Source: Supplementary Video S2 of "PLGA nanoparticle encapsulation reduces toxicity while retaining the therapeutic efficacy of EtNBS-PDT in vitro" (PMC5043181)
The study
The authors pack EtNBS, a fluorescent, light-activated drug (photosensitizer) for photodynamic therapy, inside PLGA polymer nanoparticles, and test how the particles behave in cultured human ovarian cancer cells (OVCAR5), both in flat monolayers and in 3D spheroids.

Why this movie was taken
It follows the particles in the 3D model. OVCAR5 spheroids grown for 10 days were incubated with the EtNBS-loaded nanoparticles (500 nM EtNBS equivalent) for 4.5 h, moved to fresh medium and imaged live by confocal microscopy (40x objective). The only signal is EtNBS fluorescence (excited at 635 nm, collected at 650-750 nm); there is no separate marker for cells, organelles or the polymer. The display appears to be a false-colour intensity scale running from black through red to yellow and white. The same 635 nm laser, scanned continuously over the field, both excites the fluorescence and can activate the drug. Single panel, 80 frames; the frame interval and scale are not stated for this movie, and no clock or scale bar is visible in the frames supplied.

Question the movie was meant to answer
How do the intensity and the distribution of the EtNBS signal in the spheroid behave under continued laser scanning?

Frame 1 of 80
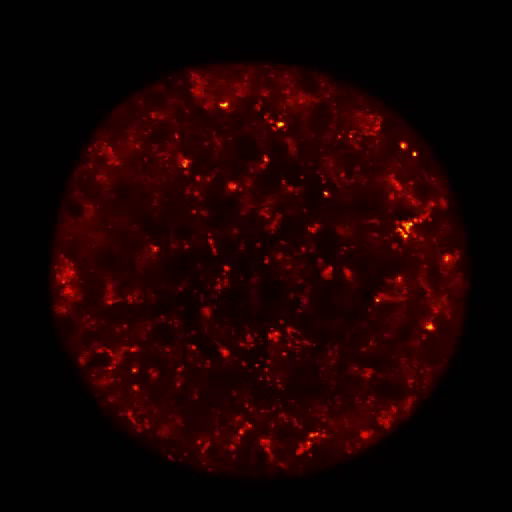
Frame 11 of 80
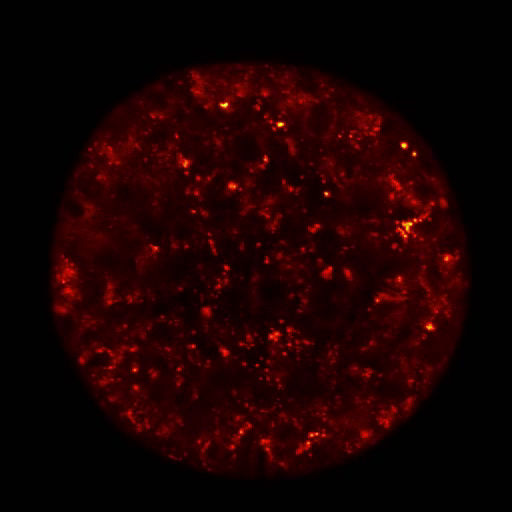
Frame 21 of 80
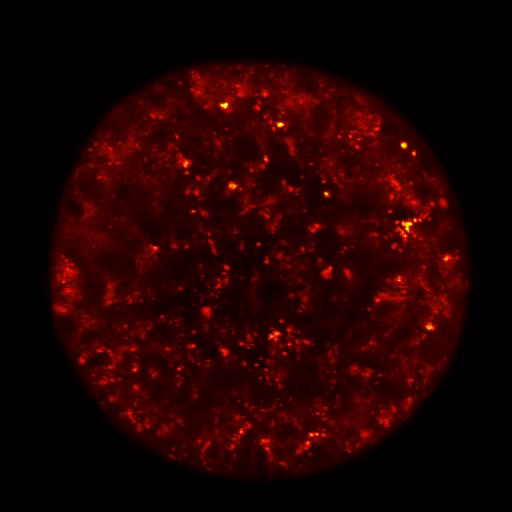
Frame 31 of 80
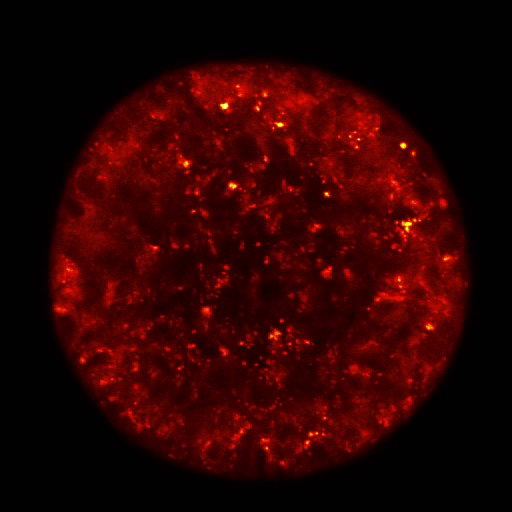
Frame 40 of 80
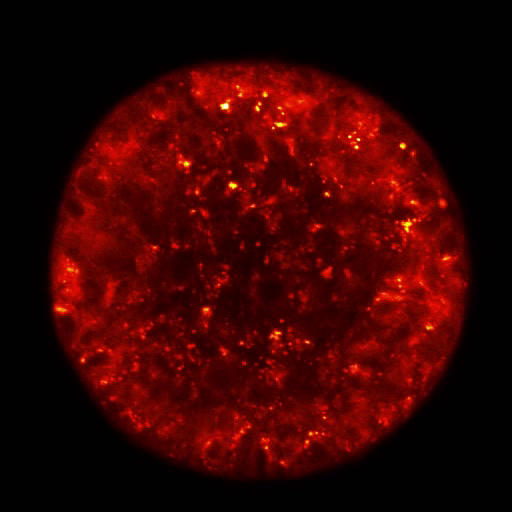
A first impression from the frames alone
The branched, beaded cluster remodels into a compact block instead of simply persisting. Seen: at the start it is a branched set of beads with an arm toward the rim. By about frames 23-41 the arm is dimmer and shorter and the core stands out. By frames 61-80 the core is a broader, smoother, block-like patch and the bead pattern is mostly lost. The notes treat the cluster as stable, but its form changes. Inference: beads in the arm may empty while core stores fuse, or drug may leave many vesicles and fill a compact membrane-rich region at the same place. An extracellular particle aggregate trapped between cells that loosens in place is also possible. Rising haze could hide the arm.

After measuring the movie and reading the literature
Drug beads fade; neighbouring patch lights up
In one tumour spheroid under red laser light, most dots of a branched drug-filled cluster lose contrast in place while a separate patch slowly brightens beside the surviving core, so that the cluster looks condensed although no movement or merging is seen.

What is missing comes first: there is no z-stack, organelle or polymer marker, or dark control, so neither the cause nor the destination of the dye is tested. This is one cluster in one spheroid.

The cluster on the right flank does change form, but condensation is not what is seen. At the start it has a bright core, a left strand of beads and a beaded arm toward the rim; Figure 6 appears to show it too. The core brightens without moving more than about a pixel. Both strand beads dim in raw signal, and strand contrast halves by frame 36. All four measured arm beads lose contrast, but later than the first reader said and with raw levels ending near or above their start. Over the cluster, 9 of 13 beads lose more than half their contrast, 2 are intermediate and 2 gain.

The late block is the old core plus a separate patch on the side away from the strand. That patch is only slightly above haze until about frame 40, then rises, with half-rise at frame 61. It grows in place, over weak spots already there, and no bright track crosses from the strand.

Rising haze added to unchanged beads would lose 0 of 252 by the same meter; the movie loses 126 of 252. However, only 21 of those 126 become dimmer in raw signal, so contrast loss is shown generally and emptying is not. The fraction also falls to 25% with a wide search window, and a 2 px blur can produce 50% loss. Pattern correlation falls to 0.70. A focal change therefore stays open, at about 20%. Against it, the outline is steady, 63 beads persist and 35 gain, and losing beads are not grouped in space.

Of 26 late compact patches, 9 were new, 12 weak and 5 already present early. New patches are not significantly nearer fading beads than chance, so bead-to-patch transfer is unsupported. The monolayer movie shows bead contrast loss, but saturation makes this weak and prevents a patch test.

The favoured explanation, about 65%, is release of EtNBS from lysosome-like stores with brightening of dye in nearby cytoplasm, some of it in compact zones. The paper already reports the punctate-to-cytoplasmic change in this movie. The nearest independent result, PMC9965410, reports free EtNBS moving from lysosomes to mitochondria after light. What remains new is cluster-level detail: unequal bead fates and a late signal that is not simply even. A z-stack with mitochondrial and lysosomal markers and labelled polymer would settle it.

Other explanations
1. Focal change or tissue swelling bringing another structure into the plane, about 20%. For: pattern correlation falls steadily to 0.70; some new patches are sharp; a 2 px blur gives the same overall bead loss, 50%. Against: mean edge radius changes only 205.8 to 207.3 px (insensitive near the equator), 63 of 252 beads persist and 35 gain, loss is not spatially grouped, loss times spread over frames 23-67. Cannot be excluded without a z-stack.

2. Fusion or compaction of beads into the core, about 5%. For: block-like end shape. Against: core centroid static, no inward tracks, added area is a separate structure on the side away from the strand.

3. Rising haze hiding unchanged beads, about 5% as sole cause. For: raw brightness of 105 of 126 losing beads does not fall. Against: the additive constant-bead control loses 0 of 252, and the strand dims in raw signal. Haze with falling bead excess is the main reading, so haze contributes to the appearance.

4. Extracellular aggregate or dye in an intercellular cleft, about 5%; untested. For: the branched outline could follow cell borders.

5. Bleaching: may contribute to the strand's raw loss but cannot create the patch.

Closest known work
PMC9965410 (opened by passages; nearest): free EtNBS in HepG2 is released from lysosomes and relocates to mitochondria after irradiation. Same dye and direction; no nanoparticles, no spheroid.

PMC5043181 (source, opened): same movie; punctate-to-cytoplasmic change and brightening; not the cluster-level detail.

PMC3158086 (opened by passages): EtNBS in ovarian 3D models; states that it bursts out of lysosomes under red light, citing Georgakoudi and Foster 1998 (not opened).

PMC7072415 (opened by passages): light relocalizes lysosomal TPCS2a to cytosol; different dye and cells.

PMC3329466 (opened by passages): light ruptures drug-filled vesicles between breast cancer cells; lead for rival 4 only.

Left as new: unequal bead fates in one cluster and late compact bright patches, in one spheroid. Other hits were seen only as search results.

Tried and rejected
Fusion by motion: no tracks, static core. Additive haze alone: constant-bead control, 0 of 252 lost (cluster). Lateral drift: too small. Local bead-to-patch transfer: not above rotation null. Strand-before-patch order (36 versus 47) is one cluster; population medians (bead half-loss 44.5; patch half-rise 50) are too broad to establish an order. General emptying: dropped, since only 21 of 126 losing beads dim in raw signal. S1 as a patch test: saturated. Fine-scale sharpness index (0.119 to 0.048) cannot separate defocus from haze and is not evidence against focal change. Bead loss at centre, middle and rim is similar (0.41, 0.50, 0.52).

